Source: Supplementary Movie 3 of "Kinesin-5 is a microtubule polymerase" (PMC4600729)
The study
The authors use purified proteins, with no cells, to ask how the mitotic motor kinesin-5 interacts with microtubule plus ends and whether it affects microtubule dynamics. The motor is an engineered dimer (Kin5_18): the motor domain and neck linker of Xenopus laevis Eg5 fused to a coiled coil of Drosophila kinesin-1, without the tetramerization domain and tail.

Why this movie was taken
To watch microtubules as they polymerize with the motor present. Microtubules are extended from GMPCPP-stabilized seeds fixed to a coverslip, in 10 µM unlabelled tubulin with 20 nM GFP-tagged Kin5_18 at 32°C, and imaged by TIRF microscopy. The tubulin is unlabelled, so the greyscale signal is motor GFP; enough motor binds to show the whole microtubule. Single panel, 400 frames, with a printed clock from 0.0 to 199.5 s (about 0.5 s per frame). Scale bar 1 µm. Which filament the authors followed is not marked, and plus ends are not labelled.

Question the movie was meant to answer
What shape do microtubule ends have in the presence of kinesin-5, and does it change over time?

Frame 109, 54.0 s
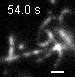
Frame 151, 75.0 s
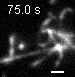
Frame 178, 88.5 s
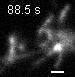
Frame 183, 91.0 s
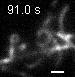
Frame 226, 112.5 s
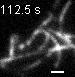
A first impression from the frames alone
A plus end seems to grow at the normal rate while still curled. Frames: the upper end of the C advances about 0.3 µm along its curve from about 55 to 75 s (near 0.017 µm/s) and meets the upper segment near 61-64 s. The hook's end, once straight, advances at about 0.018 µm/s. Motor signal runs toward both ends. Inference: tubulin addition does not need a closed, straight end, and closure may lag behind elongation by a micrometre or more. If real, the motor separates two steps usually thought to be coupled: lengthening and tube closure. The lower filament's straight tip advances more slowly, under 0.01 µm/s, so rate does not follow straightness in any simple way.

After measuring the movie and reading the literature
Curled microtubule ends keep lengthening before they straighten
With the kinesin-5 motor present, the curled microtubule ends in two movies seem to get longer while still curled, as the paper already reports, but only one of the three whose speed could be measured did so at the normal rate, and the end picked out here could not be timed reliably.

The motor is the only label here, so a lengthening GFP line is read as a lengthening microtubule. No test for added tubulin or for tube closure can be run on these films. The first reader saw a C-shaped end advance about 0.3 µm at 55-75 s and argued that curled ends grow at the normal rate before the tube closes.

The rate claim fails first. In this movie the front runs at 20-35 s, stalls or retreats until about 55 s, then jumps. Slopes for 55-75 s are 8.5-18 nm/s, but 5-32 when the window is moved by 5-10 s. A second filament lies along the same limb and another line joins the ring top. The near match to 17 nm/s carries little weight.

The advance itself is there: the front climbs the ring, crosses the top and meets the upper segment at about 61-66 s.

Other curls give a mixed answer. In Movie 2 an isolated arm lengthens from 1.96 to 3.01 µm in about 46 s, at 20.6-25 nm/s, and holds 18-26 nm/s in 20-s windows at two of three thresholds. A second Movie 2 curl makes only about 9 nm/s, and the main-movie hook 4-5 nm/s while curled, then 15-19 once straight. So all four curls lengthen overall, one with uncertain identity, but only one of three with a usable rate reaches the paper's mean of 19.1 nm/s. The straight lower filament averages 8.4 nm/s, with a 15.7 nm/s phase. No single link between shape and rate emerges from so few ends, in projection, with parts leaving the TIRF field. The kinesin-1 control shows no curl.

In the Movie 2 arm the motor signal rises with length and the bright shaft patch does not move tipward. That argues against sliding, though the patch is no true mark.

The paper already carries the biology. Fig. 3g says the curled plus end grows to a closed loop at 91 s and breaks at 98 s. The text has curved bundles that straighten into the lattice, and Fig. 7 draws extension before lateral stabilization. Addition to curving protofilaments that close later is also in print (PMC7387542). Only rates by end shape are missing.

I conclude that lengthening while curled is probably real and already reported; a normal rate is not established for this end, nor for curled ends as a group. Two-colour tubulin pulses over many ends would settle it.

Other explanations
1) Motion of the curl into and out of the TIRF field, or swinging, makes part of the front's advance. For: fast run, stall, jumps at 61-66 and 72-73 s, retreats; blur near 88-91 s. Against: the spot at (19,46) drifts only about 0.7 px, and the Movie 2 arm is steady in two of three thresholds. About 0.5 as a large contributor in the main movie; about 0.1 as the whole story in both movies.
2) A second microtubule supplies the moving tip on the right limb. For: tangent line, later separate, and bright limb. Against: after opening the arch is continuous through the top. About 0.3, main movie only.
3) Motors filling an existing dim polymer. For: label is motor only. Against: steady front in the Movie 2 arm. Not excluded; about 0.08.
4) Sliding of polymer along the contour. Against: the shaft patch does not move tipward and the curl/shaft signal rises, but the patch is not a true mark. About 0.06.
5) The curl is a bent whole microtubule, not an open bundle. Untestable here; about 0.5 µm radius is tight for an intact tube (established knowledge). About 0.1.

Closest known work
Nearest: PMC4600729 (the source; opened): same movie, growth of the curl into a loop, later incorporation, and lateral stabilization after extension; missing only growth rate by end shape. PMC7387542 (opened at passages): modelling and cryo-tomography in which microtubules elongate by adding bent GTP-tubulin to curving protofilaments that zip up afterwards; the same separation of lengthening from lateral closure, at protofilament scale; no kinesin-5 in the passages read. McIntosh 2018 (J Cell Biol) is cited there as the original; not opened. PMC7041679 (opened at passages): CLASP2 on curved protofilaments; no curl growth rate in those passages. Abstracts only: PMC3243706 (sheet-to-tube growth model), PMC10883673 and PMC6742484 (open tip structures and EB1). What is left as new: a few per-curl rates, from three usable ends.

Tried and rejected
Geodesic length from seed to tip in the main movie: path failures at 57 s and from 77 s; its 13 nm/s for 21-65 s includes a failed point and is not used. Free circle fits to the Movie 2 ring: radius often at its lower bound; its 5-13 nm/s, lower than the skeleton result, is rejected for that reason. Skeleton of the main C tip: merges with crossing filaments. Skeletons at threshold 0.35 (arm) and 0.3 (lower-left curl) in a check: failed, reported above. No frozen frames (smallest frame-to-frame difference 7.2 grey levels); no large drift. Searches found no paper measuring growth rate of curled against straight kinesin-5 ends.

